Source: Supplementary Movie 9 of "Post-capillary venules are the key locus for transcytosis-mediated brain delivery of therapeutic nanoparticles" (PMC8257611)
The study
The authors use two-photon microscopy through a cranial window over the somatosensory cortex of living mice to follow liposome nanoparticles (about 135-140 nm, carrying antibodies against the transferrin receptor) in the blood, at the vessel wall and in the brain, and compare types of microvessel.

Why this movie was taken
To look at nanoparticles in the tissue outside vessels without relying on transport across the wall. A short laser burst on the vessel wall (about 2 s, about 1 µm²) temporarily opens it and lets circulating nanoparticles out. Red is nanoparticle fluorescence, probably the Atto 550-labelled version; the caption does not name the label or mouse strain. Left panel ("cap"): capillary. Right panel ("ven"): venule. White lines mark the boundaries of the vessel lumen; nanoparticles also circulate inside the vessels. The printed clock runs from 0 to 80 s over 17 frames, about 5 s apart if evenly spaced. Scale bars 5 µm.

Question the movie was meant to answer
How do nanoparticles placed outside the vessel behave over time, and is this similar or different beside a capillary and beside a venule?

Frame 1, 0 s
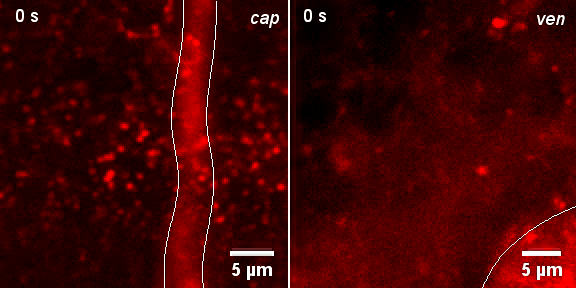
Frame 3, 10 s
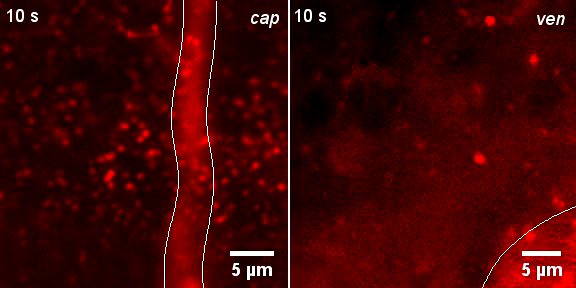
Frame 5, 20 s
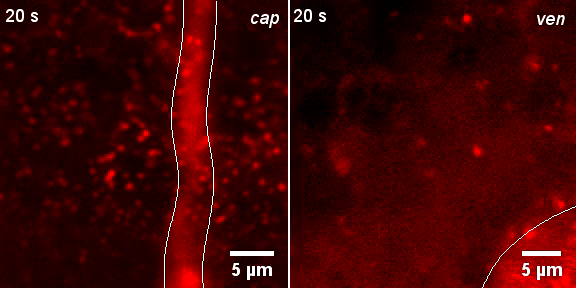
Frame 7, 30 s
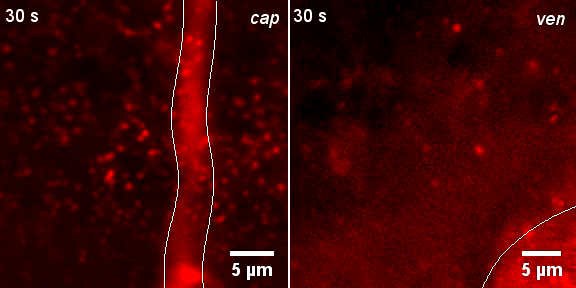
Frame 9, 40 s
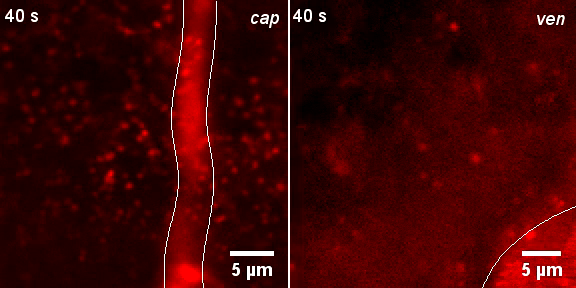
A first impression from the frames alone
Separate venular particles share one net direction of travel, even at different distances from the wall. Seen: the farthest punctum (about 11 µm) and the large punctum (about 5 µm) end displaced along nearly the same axis, and that axis is not the local wall normal. A near-wall pair and another mover 2-3 µm from the wall also end shifted to the same side. Label at the wall and a cell-like hazy body stay put, so tissue drift is unlikely. Inference: independent random walkers should not share a heading. A weak bulk fluid drift through tissue or a wider space, which particles join only when unstuck, would explain shared direction with unequal distance and timing. Few particles were tracked, and focus losses may bias the sample.

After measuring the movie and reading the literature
Most particles beside one leaky venule shift leftward
In one 80-second recording beside a laser-opened brain venule, 7 of the 8 moving nanoparticles I tracked ended further left and one went straight up, but once neighbours are counted together this is not statistically secure and its cause is untested.

When the wall of a brain venule is briefly opened with a laser, liposomes escape into the tissue. The first reader proposed that separate particles share one direction and inferred a weak bulk flow. The tests that would settle the cause cannot be run here: the laser point, the delay after the burst and the depth are not given, and no other movie I opened shows a comparable venule.

A one-sided excess is visible, in 1 field. Of 8 movers I tracked, 7 end further left: the top punctum by 11.1 um, the large one by 5.3 um, two near-wall movers left and down-left. The eighth climbs 5.9 um straight up, and a near-wall punctum stays put. Neighbours in one gap are not independent. Counted as 5 localities the bias has p 0.085, and removing single localities moves it between 0.04 and 0.21. Localities that did not suggest the idea give p 0.19. Unselected linking finds 14 of 20, 9 of 11 and 5 of 7 tracks going left at three thresholds. So the count leans one way without being secure.

Drift alone does not explain it. Some landmarks creep 0.5-0.7 um to the same side and others oppose it; subtraction leaves the bias but weakens it to p 0.12 by locality. Capillary particles barely move, median about 0.1 um, though that is another recording.

What moves the particles is untested. They do not step together. A fan spreading from the venule side fits as well as one heading, which is what a leak from a wounded wall, steered by tissue gaps, could produce. Against this, 2 of 11 unselected tracks at the middle threshold go inward, each by 1.1 um, and several tracks are no straighter than random turns. Chance remains a strong rival.

The source paper prints most of it. The venule example in Fig. 6d is this field, with its leftward tails drawn but not remarked on in the text I read. The pooled plot of 64 tracks in 2 mice spreads to all sides. In Fig. 2h, two laser-released neighbours pass each other. In peer review the authors could not rule out advection and showed clear parallel drift of the same liposomes after pressure injection; a reviewer warned of laser-driven outflow. Laser-ruptured arterioles push plasma outward.

Verdict: a modest one-field bias, probably ordinary outward spread or chance; at most a new case of a known kind. Mapping headings around known laser points at several venules would decide.

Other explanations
1) Independent movers in randomly oriented gaps, a chance excess plus focus losses. About 38%. For: 5-locality p 0.085, held-out p 0.19, dependence on linker and on single localities; pooled tracks go all ways; in Fig. 2h two adjacent laser-released particles change relative position within 5-15 s. Against: 7 of 8 own movers end left.
2) Physiological perivascular or interstitial flow in one direction (first reader). About 12%. For: same-side bias with 0.1-0.7 um landmark shifts. Against: D at 77 deg, no synchrony, recent wall injury, pooled plot. Different flow directions at different sites are not excluded.
3) Tissue drift or swelling. About 3%. Some landmarks creep 0.5-0.7 um the same way, but A, B and D move 5-11 um, and the wall punctum moves the other way.
4) Identity swaps or scan artefact. About 2%. The authors' hand tracks in Fig. 6d overlap A, B, C, H and D/E in part, though D's jump is ambiguous and automatic linking did swap A and H. The still capillary panel is a separate recording.

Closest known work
Nearest: PMC8257611 (source, opened with its peer review file). Response Fig. 12 shows the same liposomes moving in parallel about 5 min after pressure injection; Fig. 6d already draws most of these very tracks. What is left as new: only the remark that, in this one field, most laser-released particles shift to one side, without injection into the brain.
PMC6242982 (opened, passages): net directed particle flow around arteries; microspheres not drawn to veins. Differs: vessel, infusion, thousands of tracks.
PMC9223597 (opened, passages): amyloid around penetrating arteries and veins moves slowly, without steady direction. Differs: masses, 30 min sampling.
PMC3197572 (opened, passages): laser-ruptured arteriole pushes plasma outward and compresses tissue. Differs: arteriole, much larger injury.
PMC12092104 (opened, passages): model; says velocity data for the brain interior are lacking.
Seen in search only, not opened: PMC7979157, PMC11291892, PMC8352970, PMC11022608.

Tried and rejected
Drift as sole cause: nine landmarks followed, five regions correlated, shift subtracted. Unselected linking at 3 thresholds: bias in the same direction, p 0.019-0.085 for tracks > 1 um of min 4 points, but 0.08-0.4 for min 6. Synchrony: none. Common heading versus source fan: not separable. Held-out localities: p 0.19. Five localities: p 0.045 with the authors' D2, 0.085 without; leave-one-out 0.04-0.21. My earlier draft said every mover goes outward; true for the selected tracks only. Registration script failed once and was rerun as a check. Pooled plot read by eye only.

